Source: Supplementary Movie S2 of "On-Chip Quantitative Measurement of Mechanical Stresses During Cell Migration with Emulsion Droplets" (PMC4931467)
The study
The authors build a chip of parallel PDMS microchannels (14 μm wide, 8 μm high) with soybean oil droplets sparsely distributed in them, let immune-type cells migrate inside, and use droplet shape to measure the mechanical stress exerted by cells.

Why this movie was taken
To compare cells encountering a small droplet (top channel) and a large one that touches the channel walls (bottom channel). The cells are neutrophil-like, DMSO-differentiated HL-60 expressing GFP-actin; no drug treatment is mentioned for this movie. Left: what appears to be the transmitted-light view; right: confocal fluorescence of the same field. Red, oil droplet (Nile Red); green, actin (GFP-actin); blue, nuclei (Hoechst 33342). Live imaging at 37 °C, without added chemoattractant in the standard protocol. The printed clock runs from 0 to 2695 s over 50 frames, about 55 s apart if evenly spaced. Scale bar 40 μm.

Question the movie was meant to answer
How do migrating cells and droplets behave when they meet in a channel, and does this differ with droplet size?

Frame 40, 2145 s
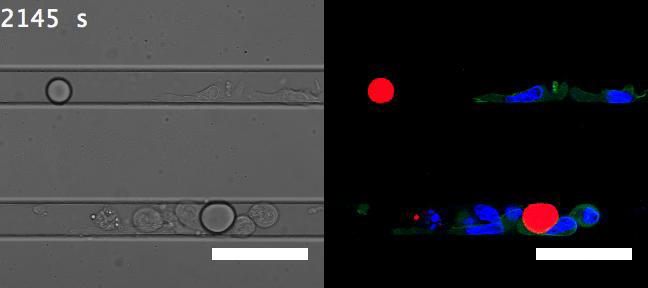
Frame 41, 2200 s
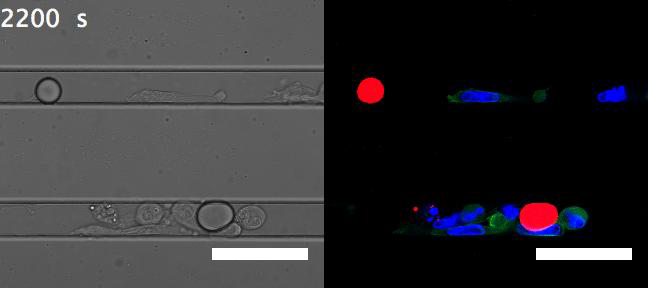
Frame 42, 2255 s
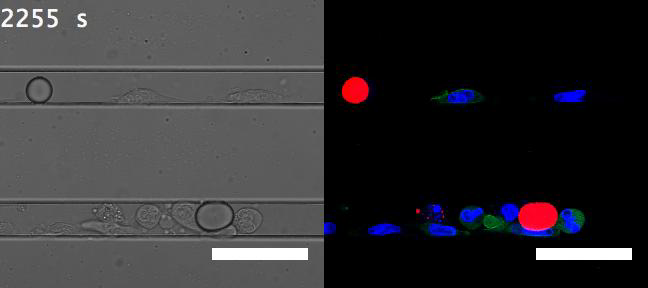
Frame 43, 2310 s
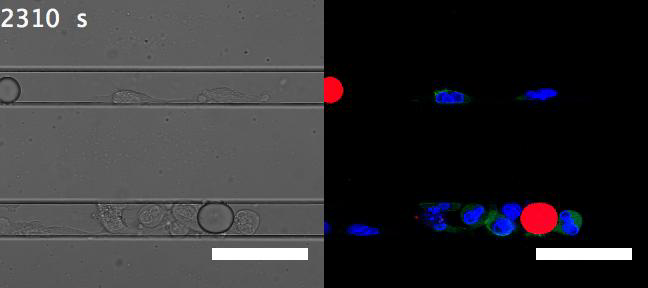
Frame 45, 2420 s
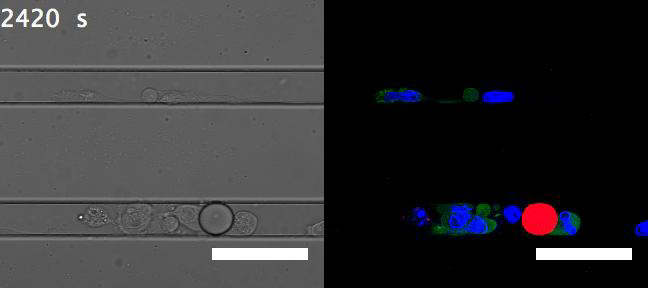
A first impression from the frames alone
Nucleus appears to be the rate-limiting part in one slow, highly loaded passage. Seen: the Hoechst-stained nucleus thins to a band beside the oil and advances only about 2-3 µm in frames 41-42, while the droplet is stretched to about 1.3-1.4. It then moves about 14 µm and rounds up as the droplet relaxes to about 1.2 in frame 43. Inference: nuclear compression holds the load and its release frees the oil. Other crossings finish within one or two frames, so this cell, its nuclear stiffness or the crowd ahead may differ. The crowd loosens just before release, which is a real confound.

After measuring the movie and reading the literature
Squeezed nucleus passing a droplet: the paper's Figure 4
In one cell of a neutrophil-like line, the nucleus flattens and stalls beside an oil drop while the drop is most deformed and then jumps free and rounds up, but this is the very crossing the authors already published as their Figure 4.

The causal test is missing: no movie alters the nucleus, so whether the nucleus limits the rate is untested. What follows concerns one cell.

A neutrophil-like cell moving left squeezes between a wall and a large oil droplet. The reader's observation is there. The nucleus enters in frame 40, becomes a band about 3.3 um thick in 41-42, creeps about 3 um between them, then moves about 12 um and rounds up in 43. Droplet aspect ratio runs 1.13, 1.19, 1.36, 1.36, 1.19, 1.13 over frames 39-44, against 1.10 at rest. Bright-field agrees.

It is the most loaded of five deforming episodes; the others peak at 1.21-1.25. Above 1.16 it lasts four frames against one, two and two in the other complete ones. An earlier clipped measurement hid this. At 55 s sampling and n = 1, why it is slower cannot be told.

Does the nucleus hold the load? Partly supported. In frame 39 the actin tip has passed while the droplet is near rest. Load peaks with Hoechst filling the gap, and across the movie the two rise together (Spearman 0.59-0.70). At release the lobe ahead barely advances while the nucleus catches up, which argues against the loosening crowd as trigger, if that lobe is this cell's front. In S1 one nucleus is drawn out over a deformed droplet with open channel ahead.

Against: frames 20, 35 and 43 are deformed with no Hoechst in the central gap; one nucleus passed in 26-28 with almost no recorded deformation; the crossing in 14-17 shows no hold, and a small-then-large step is clear in only one other crossing, 20-22. Nuclear bulk, stiffness, cell size and rear contraction cannot be separated. The Y-27632 movie shows nuclei held beside the droplet, which fits a need for contractility.

The decisive point is that this event is published. Flipped vertically, frames 39-43 are the five panels of Figure 4A, with the nucleus enlarged in 4B. The text says the nucleus is squeezed and elongated, that maximal droplet deformation coincides with its passage, and, by citation, that the nucleus limits deformation most in constrictions. Hold-then-recoil is known in fibrosarcoma cells, nuclear limits on passage in dendritic cells, with HL-60 softer, and nuclear softening changes an oil interface over neutrophils.

Left as new are only the step sizes and duration of one cell. The finding is real, and is the paper's own illustration.

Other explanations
1. Crowding downstream (30% as a contributor to timing). For: an elongated cell lies ahead along the same wall in frame 40 and has moved off by 42, before release; this passage is also the longest, in a crowded lane. Against: the lane had opened one frame before release; the apparent front did not advance at release; one S1 nucleus spanned the droplet for about five frames at 40 s with open channel ahead.
2. Actomyosin rear squeezing sets the timing (40%, not exclusive). For: a rounded rear lobe behind the droplet in 41-42; Y-27632 reduces crossing; in HL-60 cells in rigid constrictions myosin II affects speed and is required only at 1 um (PMC4796365). Against: does not by itself explain peak load with Hoechst in the gap.
3. Total cell size or volume, not nuclear stiffness (40%). Cannot be separated: the nucleus fills most of the body, and the target gap (2.75 um) was wider than in other crossings (1.5-1.7 um).
4. A stiffer or larger nucleus in this cell (20%). It is the outlier in load and, at AR >=1.16, in duration (4 against 1, 2, 2 frames), but n = 1. In-plane nuclear area was 53-68 um2 and was not compared between cells.
5. Image artefact (under 3%). Bright-field shows the same distortion, four masks agree, neighbours are continuous.

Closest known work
Nearest: PMC4931467 (source, opened): same event, same nuclear squeezing and rounding, same coincidence of peak droplet deformation with nuclear transit. Left as new: only the step sizes and duration of one cell.
PMC6627020 (opened): HT1080 cells; delay during nuclear compression, then rounding with an up to sixfold speed peak ('recoil'), dampened by TSA or lamin A/C loss. Same hold-then-jump; differs in cell type and in collagen or rigid pores.
PMC4796365 (opened): HL-60-derived neutrophils and dendritic cells in rigid constrictions; the nucleus limits dendritic-cell passage; HL-60 pass 1 um, consistent with a soft nucleus; myosin II proposed to set passage time. Differs: rigid walls, no droplet load.
PMC12140350 (passages opened): neutrophils deform an oil-media interface; TSA softening increases confinement. Similar liquid load; different geometry.
PMC9376816, PMC6288403, PMC11338266: search abstracts only, not opened.

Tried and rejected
A mask without the blue overlap inflated target AR. A crop that clipped the lower edge inflated the other crossings and had led me to say this passage was no longer than others; redone with four masks and the statement withdrawn. 'Nucleus only' loading rejected: frames 20, 35 and 43 are deformed with no Hoechst in the central gap. S1 AR durations not ranked, because two cells often flank the droplet; S1 segmentation area drifts from about 1570 to 1200 px, so small AR differences there are unreliable. S3 judged by eye.

